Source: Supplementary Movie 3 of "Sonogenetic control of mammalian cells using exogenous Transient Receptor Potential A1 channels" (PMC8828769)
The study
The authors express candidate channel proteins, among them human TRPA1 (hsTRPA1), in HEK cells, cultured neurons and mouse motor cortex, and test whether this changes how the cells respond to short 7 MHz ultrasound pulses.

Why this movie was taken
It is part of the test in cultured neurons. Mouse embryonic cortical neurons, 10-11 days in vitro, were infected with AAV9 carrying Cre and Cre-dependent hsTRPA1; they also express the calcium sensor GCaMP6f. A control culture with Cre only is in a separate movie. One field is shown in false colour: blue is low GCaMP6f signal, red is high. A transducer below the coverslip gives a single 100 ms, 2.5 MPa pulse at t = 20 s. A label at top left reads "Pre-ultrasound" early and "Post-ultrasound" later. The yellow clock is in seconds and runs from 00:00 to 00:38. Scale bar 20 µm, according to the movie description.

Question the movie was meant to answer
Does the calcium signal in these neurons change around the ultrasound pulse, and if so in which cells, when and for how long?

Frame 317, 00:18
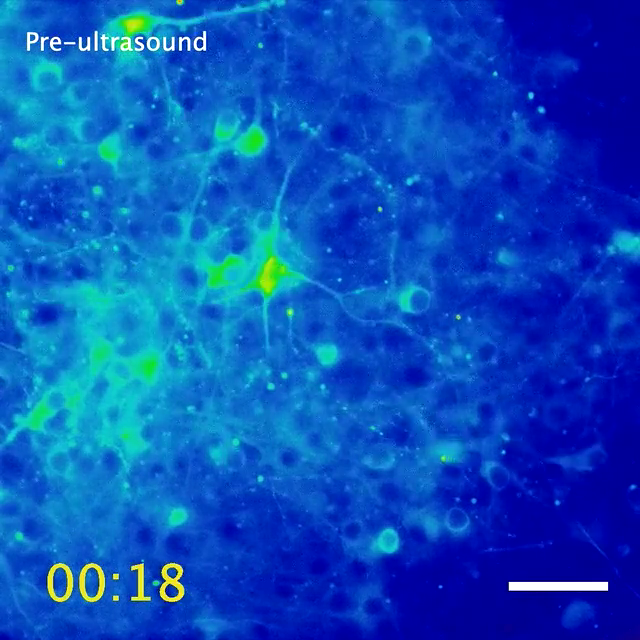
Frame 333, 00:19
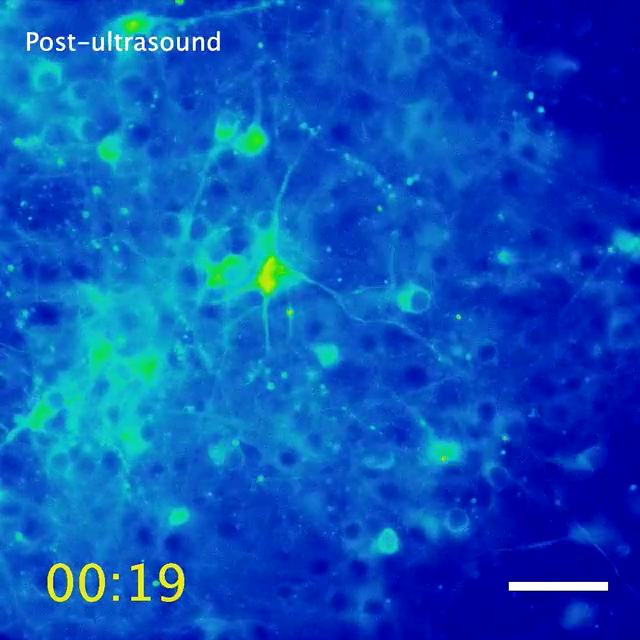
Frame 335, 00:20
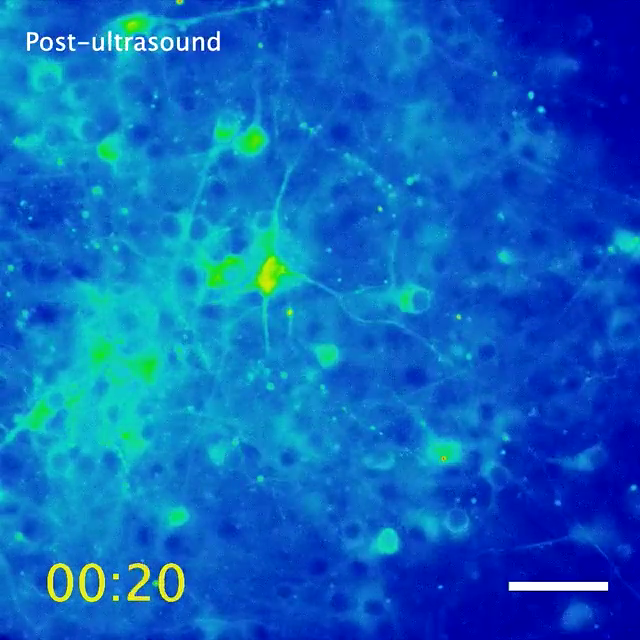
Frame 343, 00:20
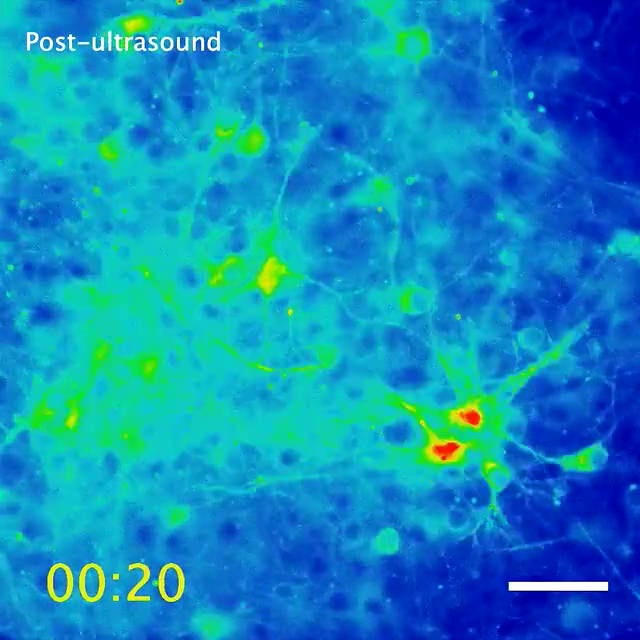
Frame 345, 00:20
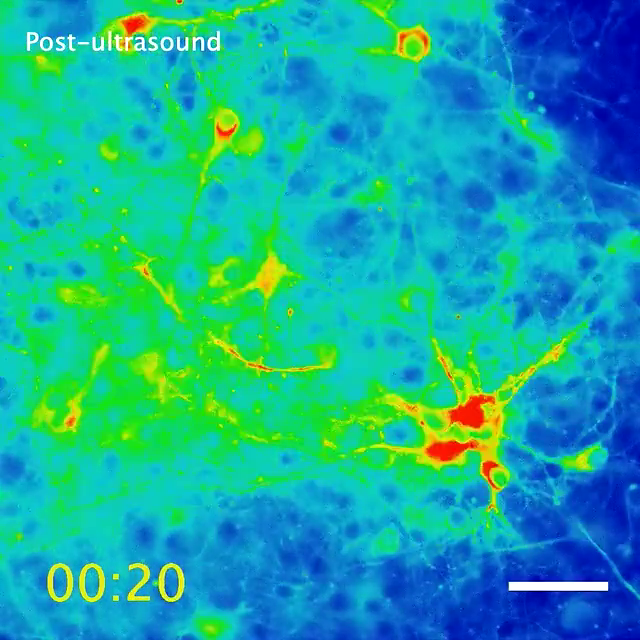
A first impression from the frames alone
Recruitment order appears to reverse between the burst before the pulse and the surge after it. Seen: at the start of the second burst (frame 317) the upper-margin neuron and the multipolar neuron are already clearly raised, while the sparse-edge soma is only a faint blur that strengthens by frame 333. After the label change the order turns round. By frame 343 the sparse-edge somata are at the top of the scale, while the multipolar and upper-margin cells have gained little, reaching it only by about frame 349. Inference: if the surge were simply the fading burst flaring up again, the same cells might be expected to lead. A changed starting point favours a new trigger, such as TRPA1 current in cluster cells. It also weakens my summary's emphasis on shared leaders. Alternatives are that cells which had just fired hard were held back by calcium-activated potassium current or synaptic depression, or that spontaneous bursts start at varying sites.

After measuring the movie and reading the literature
Ultrasound burst starts in a different neuron
In one dish of TRPA1 neurons, the single burst at the ultrasound pulse was led by a different neuron from the burst that began 1.3 s earlier, but that neuron also fired early in both spontaneous bursts, so the starting cell changed without a general reversal of order.

The first reader proposed that the order of recruitment reverses between the burst before the ultrasound pulse and the surge after it, favouring a new trigger such as TRPA1 current in cluster cells. The limits come first: one pulse, two spontaneous bursts, no synaptic blocker, no TRPA1 tag. Cause and mechanism are untested.

The change of leader is seen. In the pre-pulse burst the upper-margin neuron is first of 89 sites; the cluster soma is 13th and the multipolar neuron 14th, practically tied. At the pulse the cluster soma is first of 161 sites, the upper-margin neuron 20th and the multipolar neuron 159th. The cluster soma leads by about 0.2 s and 0.5 s at every threshold tried. Its lead over the upper-margin neuron survives neuropil subtraction; the multipolar delay cannot be checked that way.

A general reversal is not seen. In the earlier spontaneous burst the cluster soma (10th of 69) already precedes the multipolar neuron (67th). Across sites the orders of pre-pulse burst and surge are unrelated (rho -0.08, p=0.44; local +0.30, p=0.12). A negative correlation found first came from a field-wide brightness step at the pulse, which the Cre-only movie also shows.

Holding back of cells that had just fired is a weak main explanation: the cluster soma had fired nearly as strongly as the upper-margin neuron, and prior amplitude does not predict onset (rho -0.09).

A starting cell set by the pulse is the best reading, at about even odds. The cluster soma starts within about one sampled frame of the step, and the median site follows 0.4 s later. In Movie 5, order is conserved in all ten pairs of five pulses, also with neuropil and amplitude removed (rho 0.63-0.88), although the very first cell alternates. But Movie 5 has no spontaneous burst, so its order may be the network's usual one. And the lead soma of Movie 3 was early in 3 of 3 events, so it may just be excitable. TRPA1 is not singled out: in the control, one spontaneous event and one pulse also start in different places.

The paper reports direct activation with partial TTX block and plots broad latencies, but in the parts read gives no recruitment order. That burst order depends on the trigger's site is known from electrodes, though other work finds evoked and spontaneous orders alike. Direct ultrasound excitation without added channels is known too. What remains is one ultrasound example of a known kind. Many pulses at random delays, with tagged TRPA1 and with and without CNQX and AP5, would decide.

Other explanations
1. Bursts start at varying sites and this is one more. For: the 2 spontaneous bursts have different leaders; with neuropil subtracted 0 of 3 event pairs in Movie 3 shows a significant shared order (rho 0.21, 0.14, 0.30). Against: onset within about one sampled frame of the pulse-linked step; order repeats in Movie 5. About 30%.

2. An excitable cell that joins early in any burst is simply first to respond to a diffuse stimulus (no special TRPA1 expression). For: early rank in 3 of 3 events. Against: does not by itself explain why the upper-margin neuron, leader just before, waits 4 frames. Compatible with a pulse trigger; counted within the 50%.

3. Cells that had just fired were held back. For: upper-margin and multipolar neurons fired before and are later. Against: the cluster soma fired too (rise 81 against 100 and about 60) and leads; prior amplitude does not predict surge onset over sites (rho -0.09, p=0.26). About 15% as the main cause.

4. Optical or display artefact. For: real field step and softer focus at the pulse, nonlinear scale, clipping; the multipolar delay is not recoverable locally. Against for the lead itself: rise confined to a soma and dendrite, survives local subtraction, image shift 0.1 px or less. About 5%.

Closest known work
Nearest: PMC3704672 (opened in full). Electrically stimulated rat cortical cultures: several burst leaders and directions, evoked order depends on stimulating site relative to the leaders. Same: starting site follows the trigger. Differs: electrodes, a defined stimulus site, many bursts. What is left as new: one example with ultrasound and imaging.
PMC5567348 (passages opened): evoked and spontaneous rank orders remarkably similar whatever the stimulus site, once the early direct component is set aside. This speaks against reading a different order as the rule.
PMC8789820 (passages opened): ultrasound excites wild-type cortical neurons after about 200 ms, little affected by AP5/CNQX; so direct excitation is known and needs no added TRPA1.
PMC3240556 (abstract opening only): localised burst initiation sites. PMC13433133 (abstract opening only): stimulation and burst initiation zones.

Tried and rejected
General reversal: a first comparison gave rho -0.25, p=0.018, but with frame 331 as baseline it included the optical step; with frame 335 it is -0.08, p=0.44.
Similarity of the two spontaneous bursts (rho 0.46): lost with neuropil subtraction (0.21, p=0.44, n=16).
Movie 5 order as an amplitude effect: larger responders do cross earlier (rho -0.26 to -0.45), but removing amplitude leaves 0.63-0.88 (neuropil-subtracted).
Fixed single leader in Movie 5: rejected, the first cell alternates among 2-3 cells.
Multipolar delay with neuropil subtraction: no measurable rise, so undecided.
Splicing or drift at frames 325-345: shift 0.1 px or less. Movie 4 has abrupt uniform brightness jumps at frames 69 and 322-323; its absolute levels were not used.

